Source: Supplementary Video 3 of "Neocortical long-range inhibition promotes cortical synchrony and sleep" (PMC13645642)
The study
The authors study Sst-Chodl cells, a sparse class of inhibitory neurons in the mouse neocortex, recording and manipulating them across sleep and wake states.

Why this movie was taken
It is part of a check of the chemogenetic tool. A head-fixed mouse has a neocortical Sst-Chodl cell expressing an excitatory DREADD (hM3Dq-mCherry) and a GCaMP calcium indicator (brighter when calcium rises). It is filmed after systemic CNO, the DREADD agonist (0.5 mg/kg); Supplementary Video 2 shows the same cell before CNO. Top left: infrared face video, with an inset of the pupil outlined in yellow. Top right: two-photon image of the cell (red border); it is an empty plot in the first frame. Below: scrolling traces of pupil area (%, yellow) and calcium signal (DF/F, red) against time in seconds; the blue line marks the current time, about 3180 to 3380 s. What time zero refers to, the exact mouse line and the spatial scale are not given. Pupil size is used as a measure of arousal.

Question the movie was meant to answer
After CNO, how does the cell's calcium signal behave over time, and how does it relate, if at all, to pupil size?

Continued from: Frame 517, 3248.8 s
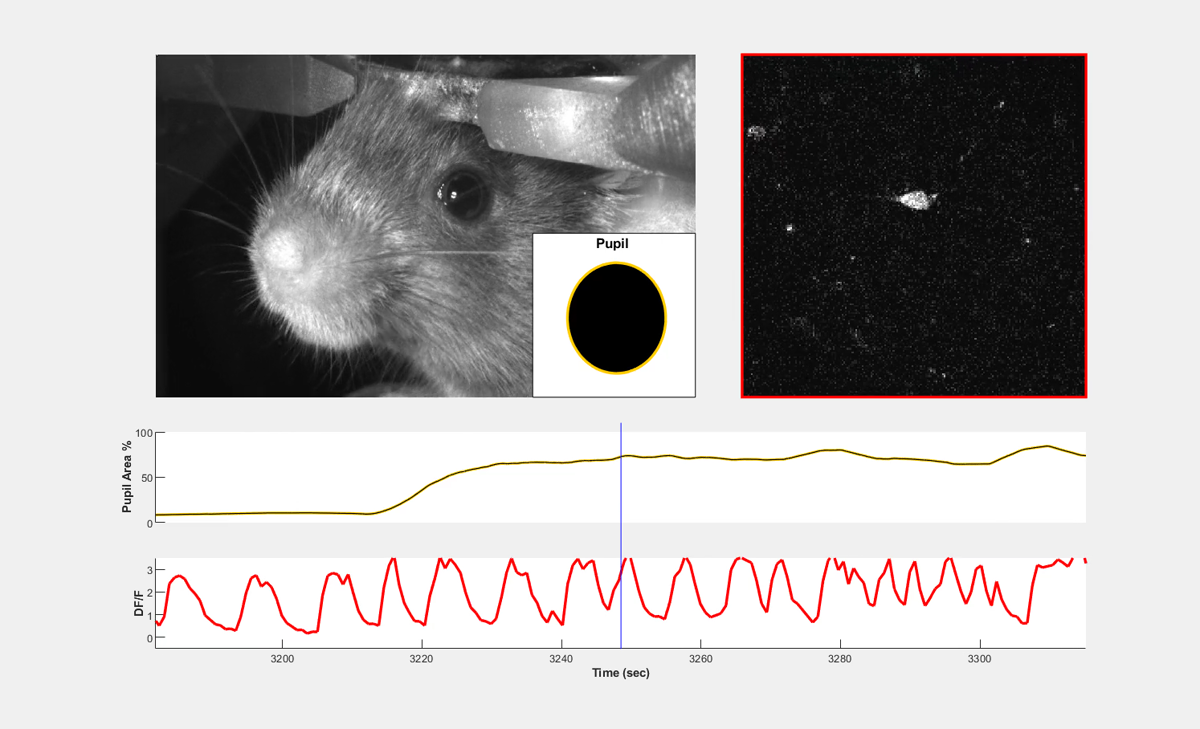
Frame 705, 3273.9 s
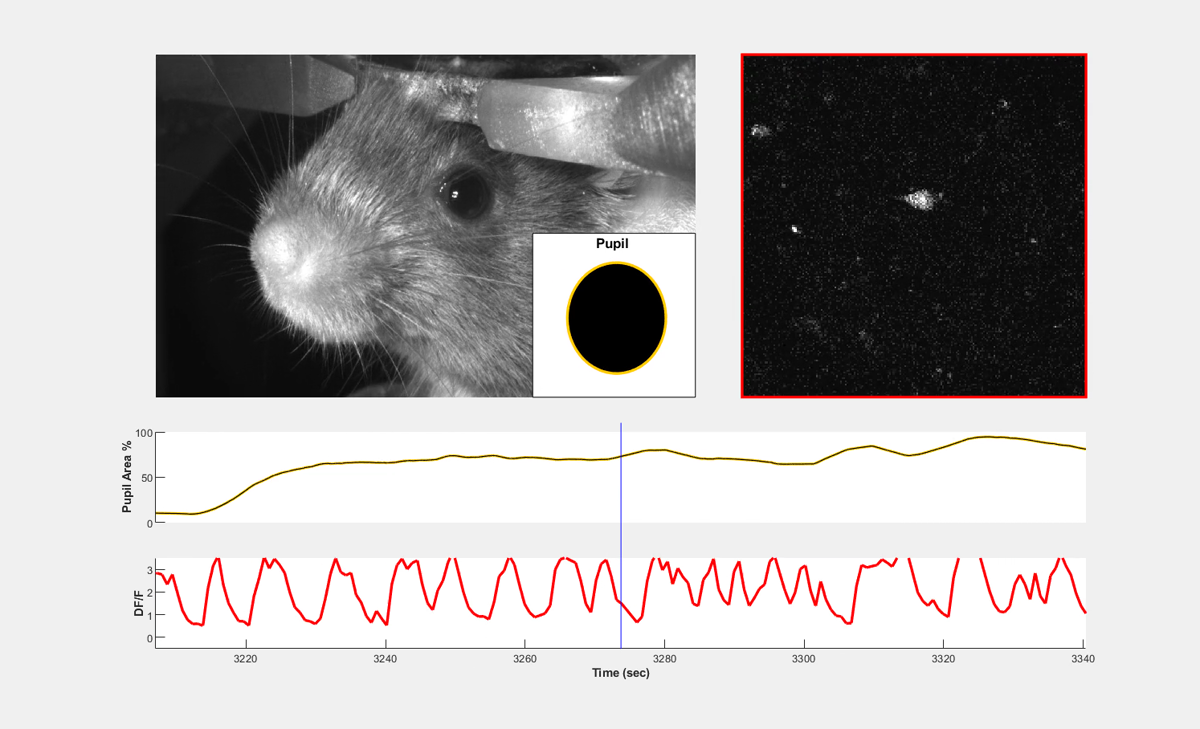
The Sst-Chodl cell keeps cycling strongly at a nearly steady level of arousal, the clearest evidence so far that pupil-indexed state does not pace each wave. Pupil area stays within about 70–75%, while DF/F repeatedly swings between about 0.8–1.2 and above 3. The soma alternates between bright and dim with these swings, while the small bright spots do not, so slight shared tissue movement is not the cause. The fainter neighbouring cell also pulses, only partly in step.

Three new waves start near 3255, 3263 and 3269–3270 s, spacing onsets by about 8, 8 and 6–7 s. The snout moves vigorously until about 3262 s and then settles, yet the last two waves run on, so sustained facial movement is not needed either. Intervals since the pupil began dilating average about 8 s, against 11 s before, and troughs are mostly higher. Aroused-state input may therefore raise the cell's excitability on top of the hM3Dq drive, although slow drift in CNO action or store filling could do the same, and the small tissue shift at arousal may have altered focus enough to lift the troughs a little.

The last peak is narrow, and calcium is now falling towards 1.5 as the pupil begins another small dilation: again, the two move oppositely.

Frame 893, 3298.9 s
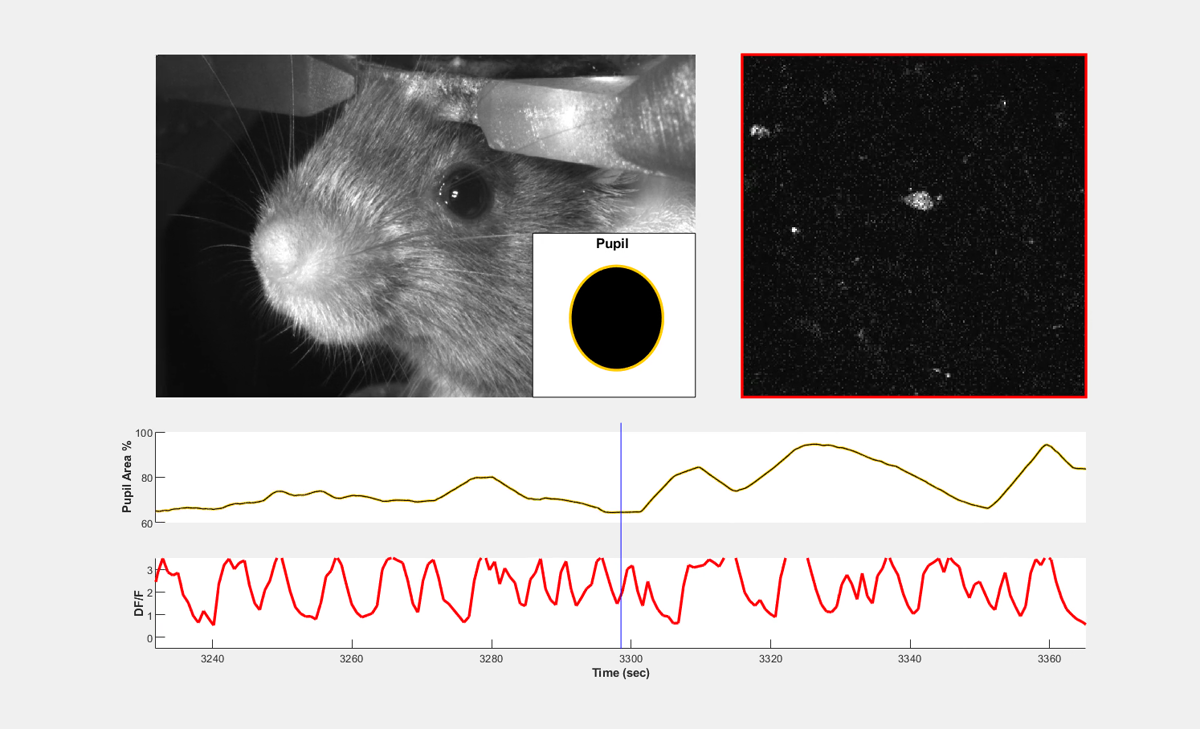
The Sst-Chodl cell shifts from well-separated calcium waves to faster, partly overlapping ones as pupil-indexed arousal eases slightly. After a deep trough near 0.7 at 3276 s, DF/F climbs to the plotted limit, just as the snout makes a brief movement, and falls through several notches. Later rises begin near 3285, 3289, 3292–3293 and 3298 s, only about 3–6 s apart, and the intervening troughs stay near 1.4–1.6. The soma flares strongly at successive peaks and is again grainier at the end, without matching flares in the small bright spots, while the fainter neighbouring cell also speeds up. Renewed spiking or store release probably begins before pumps have finished clearing the preceding load.

The pupil peaks at about 80% near 3278–3280 s, then contracts to about 65%; the rescaled axis exaggerates this modest change, and the eye stays open. The fastest cycling thus occurs as the pupil shrinks, weakening my suggestion that greater arousal quickens the rhythm, at least as a graded effect. Brief snout movements near 3282, 3284 and 3291 s fall on peaks or declines rather than at the onsets. Fluctuating synaptic input, perhaps shared by both cells, or an irregular receptor-driven oscillator could explain the change.

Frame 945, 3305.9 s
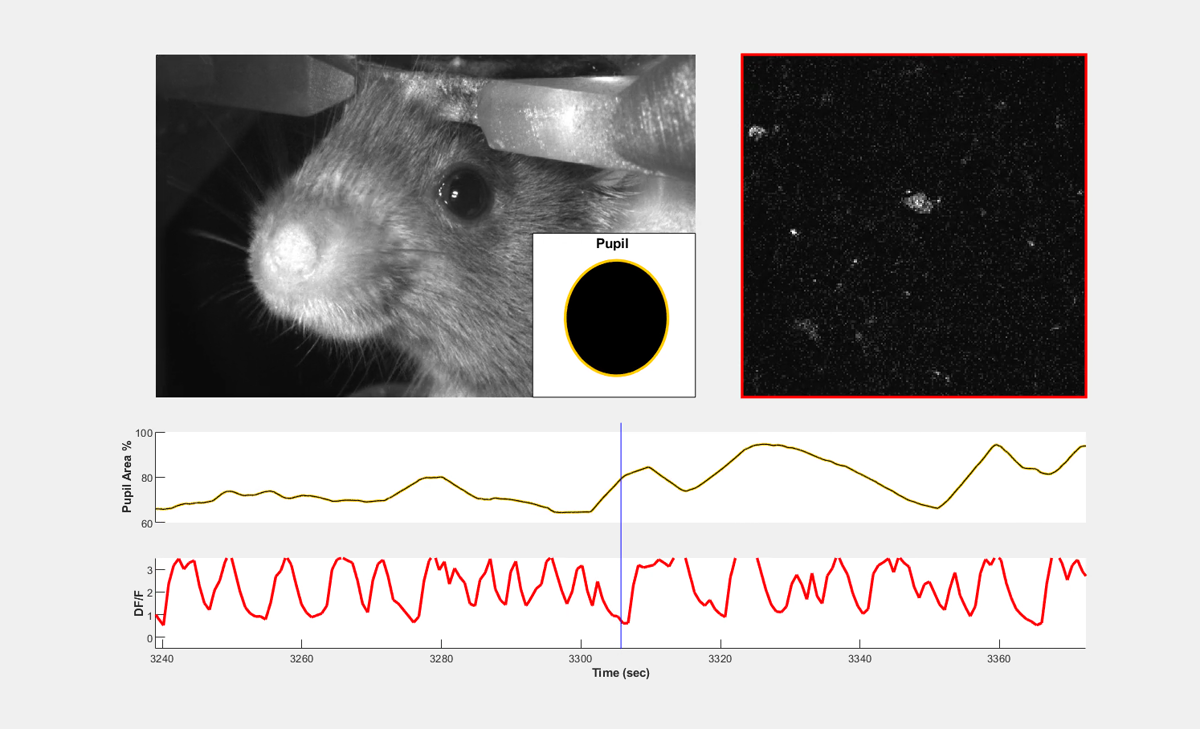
The Sst-Chodl cell leaves its fast, overlapping phase and clears calcium deeply just as the mouse arouses again, so the two signals mostly move in opposite directions. DF/F peaks at about 3.2 near 3300 s and falls to about 1.6. A smaller rebound to about 2.4 between 3302 and 3303 s, probably brief renewed spiking or store release, fails to become a full wave. Calcium then declines to about 0.8, and the soma fades from intensely bright to a grainy oval. This fading begins while the face is still, so movement-related focus shift cannot explain it.

The pupil stays near 65% until about 3301.5 s, then dilates to about 80%; the snout moves and blurs only from about 3305.6 s. Arousal-related autonomic drive therefore precedes visible facial movement. The rebound begins within half a second of the dilation, so a weak, brief response to arousal is possible, but most of the dilation is accompanied by falling calcium. Whether arousal actively inhibits the cell, or merely coincides with its clearance phase, cannot be told from one event.

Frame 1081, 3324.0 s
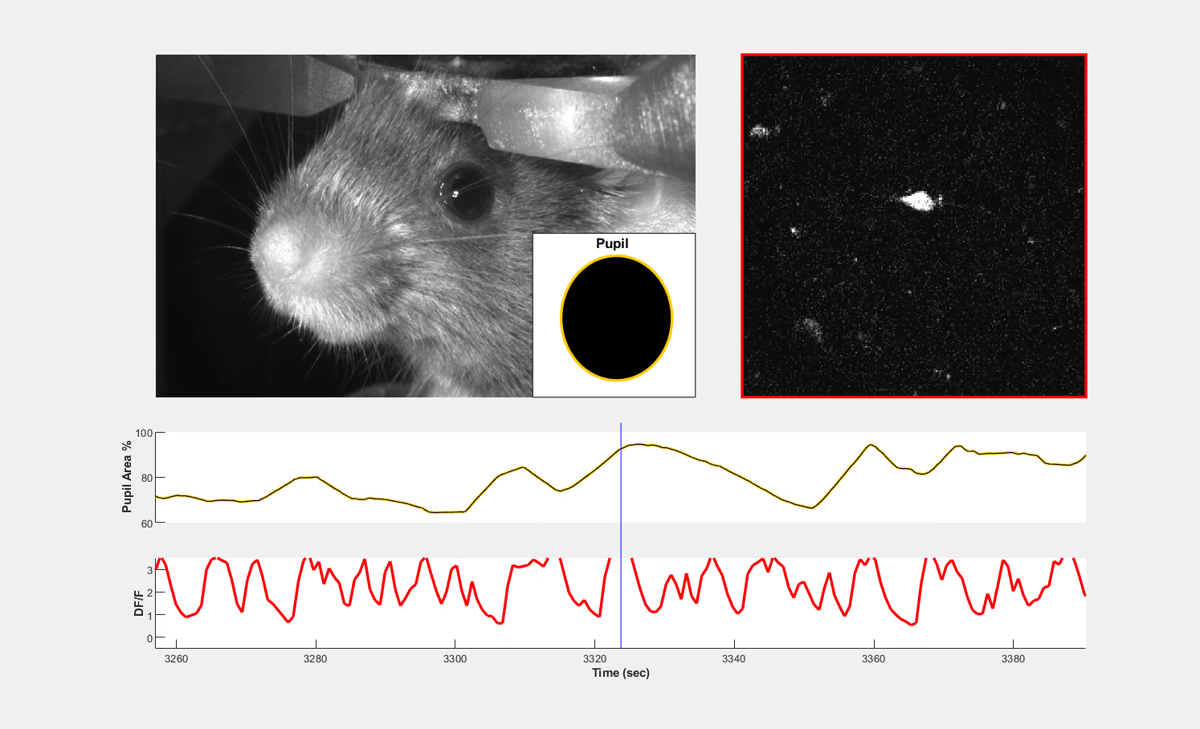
The Sst-Chodl cell switches from brief waves to a prolonged high-calcium state, so its drive can be sustained as well as rhythmic. DF/F rises steeply from about 0.6 near 3307 s, then stays above 3 for roughly 7 s. The soma remains intensely bright with a filled process while the small bright spots do not flare. Continued spiking or store release, perhaps with calcium entry through the membrane, probably balances clearance until about 3315 s. The rise follows the start of facial movement by about a second, and the next rise, near 3321 s, does the same after movement from about 3319.6 s; a further movement near 3310 s falls within the plateau. Movement-linked input could therefore help to restart the cell from a trough, but alignment with an ongoing rhythm may be chance.

The plateau itself spans both a dilation to about 84% and a constriction to 74%. Calcium then falls to about 1 as the pupil redilates, before the new wave goes off scale between 3322 and 3323 s, with the pupil reaching about 93%. The fainter neighbouring cell is also bright late in the plateau and again near 3323 s. Main onsets are now about 14 s apart, the longest interval yet despite high arousal, further weakening the idea that arousal steadily quickens the rhythm.

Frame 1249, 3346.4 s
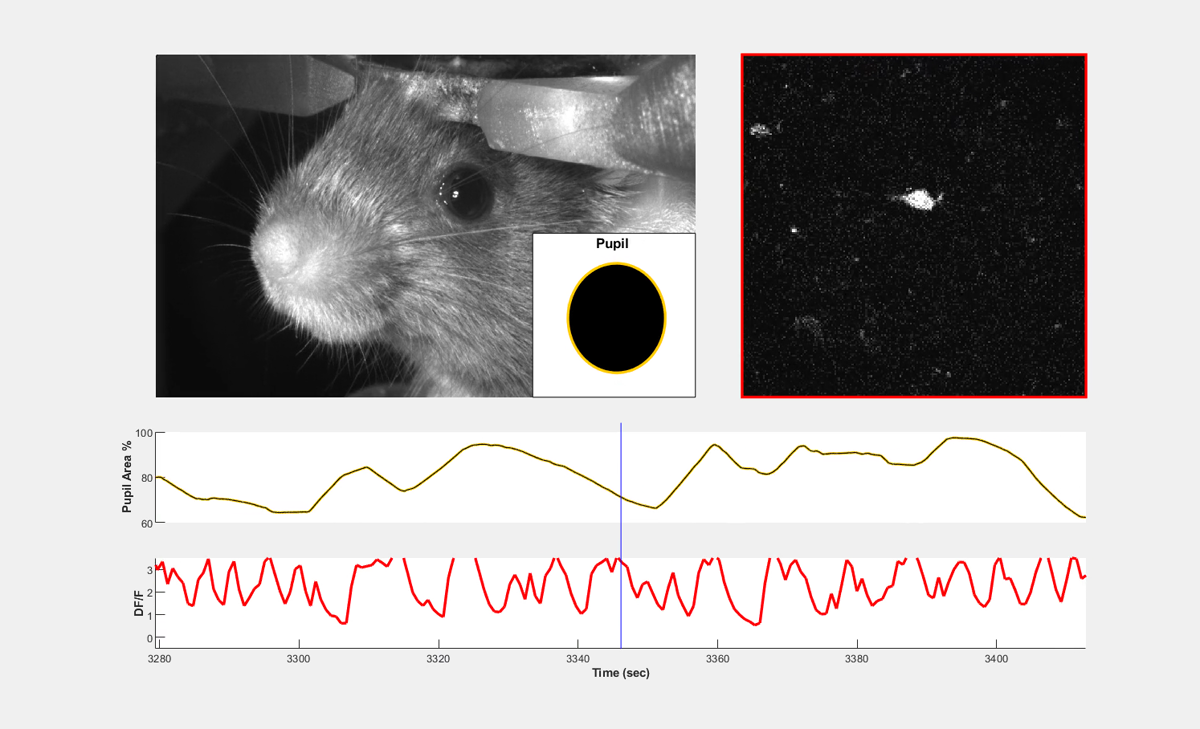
The Sst-Chodl cell returns from its prolonged high-calcium state to faster, uneven cycling while pupil-indexed arousal declines, so a fading arousal does not quiet it. The pupil peaks at about 95% near 3326 s, then constricts slowly to about 72%, probably as noradrenergic drive eases. The eye stays open; brief snout movements recur until about 3335 s, after which the face is still, consistent with calmer waking.

Over the same period, DF/F falls from off scale to about 1.1, then makes two partial peaks near 2.7 at 3331 and 3333 s. Two fuller waves follow, reaching the plotted limit near 3337 and 3344–3346 s. The partial peaks probably reflect brief spiking or store release that clearance overtook. The last wave begins near 3341 s, some six seconds into facial stillness, so movement-linked input is not needed to start one. The soma brightens and dims accordingly without matching flares in the small bright spots.

Main onsets are about 5–8 s apart, against 14 s before. Fast cycling thus again accompanies constriction, but the 11 s rhythm at a small pupil argues against a simple inverse relation. Receptor drive seems to sustain activity, with irregular timing set by something the pupil does not report.

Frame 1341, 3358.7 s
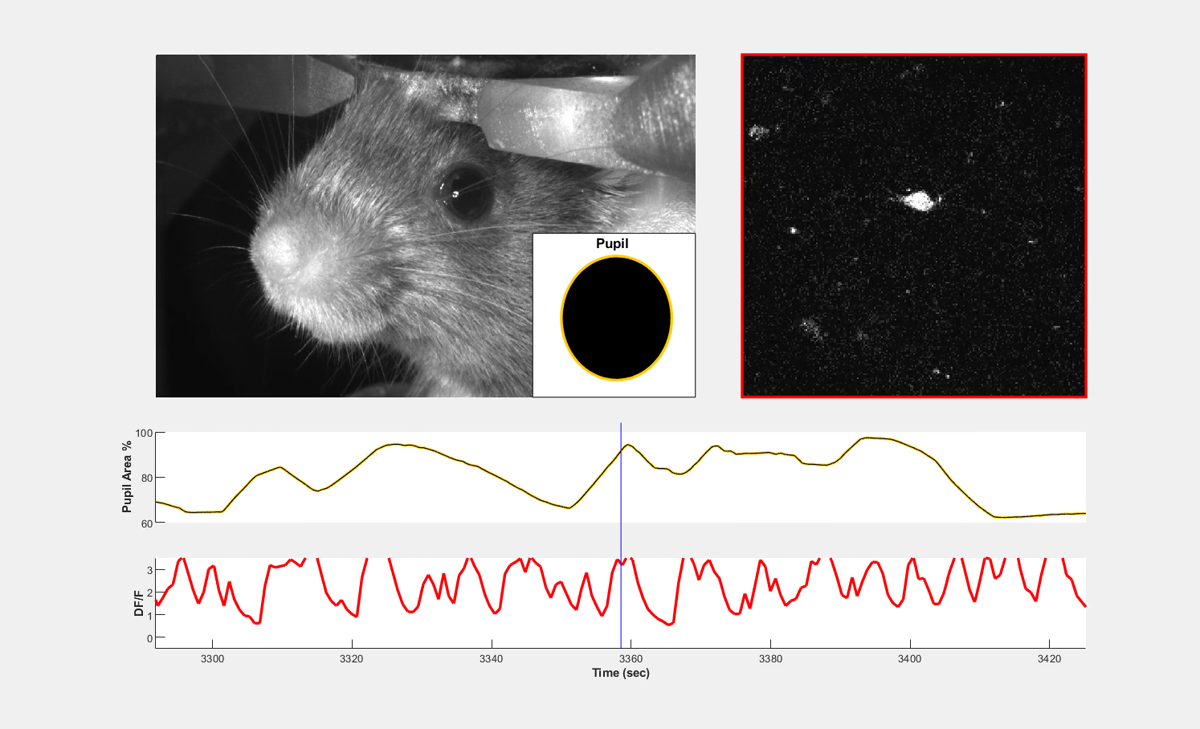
The Sst-Chodl cell runs through small, quick calcium waves and then a full one as the mouse arouses again, so a single arousal episode contains opposite phases of the cell's rhythm. The pupil constricts to about 66% near 3351 s, then dilates steadily to about 92%. Meanwhile, DF/F makes a small bump to 2.5, dips to 1.3, reaches 2.8 near 3354 s, falls to about 1.0, and finally climbs close to the plotted limit by 3358–3359 s. The soma brightens and fades accordingly, without matching flares in the small bright spots.

The smaller waves probably reflect brief spiking or store release overtaken by clearance, and the last a stronger or longer drive. Calcium starts rising about a second after dilation begins, so arousal-linked input could have triggered the 2.8 peak, but the bump before it arose during constriction. Both small waves start with the face still, whereas the full wave starts within a second of snout movement that begins near 3355.5 s.

Onsets are only about 4 s apart across both constriction and dilation, so the link I drew between fast cycling and constriction does not hold.

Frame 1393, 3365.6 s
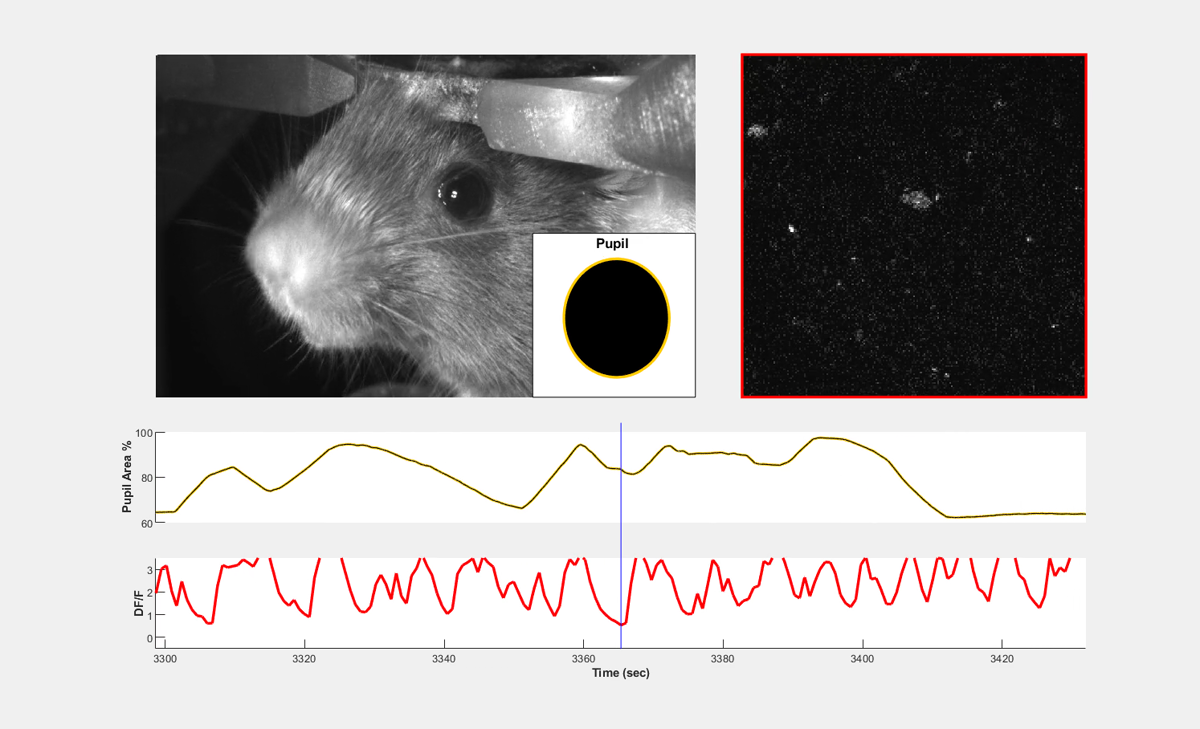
The Sst-Chodl cell ends its run of quick waves and clears calcium deeply, so the drive after CNO still leaves it real pauses. DF/F goes off scale near 3359–3360 s, drops to about 1.3 within roughly 2 s, then tails off to about 0.6 by the end. The soma fades from intensely bright to a grainy oval, while a nearby spot stays bright. The smooth, slowing fall, without rebounds, suggests that spiking or store release has largely stopped and that pumps are clearing what remains, although DF/F does not reach zero, so complete silence is not shown. The fainter neighbouring cell dims as well, so both cells pause together here.

The pupil peaks near 94%, then constricts to about 83% and levels off, so here the two signals fall together, unlike during the deep clearance near 3305 s.

The snout starts moving near 3361 s and moves more vigorously from about 3364 s. Calcium falls throughout these four to five seconds, so facial movement does not reliably provoke a prompt rise.

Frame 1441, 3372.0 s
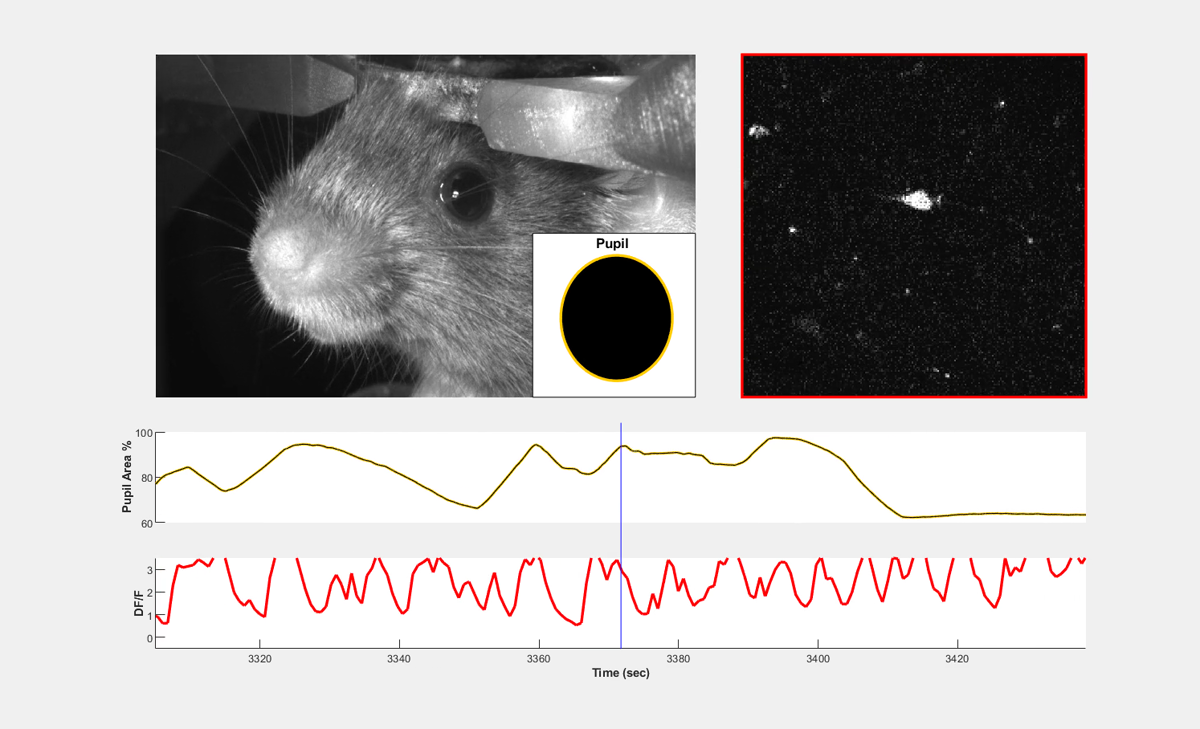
The Sst-Chodl cell restarts from a deep trough, and its calcium rise now slightly leads the pupil. DF/F climbs from about 0.6 near 3366 s to off scale within about 2 s, while the pupil is still constricting to about 81%; dilation to about 94% follows from roughly 3367 s. Pupil dilation lags noradrenergic drive by about a second in other work (PMC5105162), so this order cannot show that the cell leads brain arousal.

The soma is still dim at 3366.7 s and intensely bright by 3367.7 s, as the snout and whisker pad shift vigorously. The fainter neighbouring cell brightens at almost the same time; it has pulsed throughout, so this is probably a wave of its own rather than a change of focus, and the two cells may share an input at this restart. Vigorous facial movement had already been under way for about two seconds, and weaker movement for five, so movement-linked input remains possible but is not a tight trigger, and the onset interval of 9–10 s also fits the ongoing rhythm.

Calcium notches to about 2.7 near 3370 s, then rebounds towards the plotted limit, probably through renewed spiking or store release before clearance is complete. It is already falling through about 3 as the pupil nears its peak.

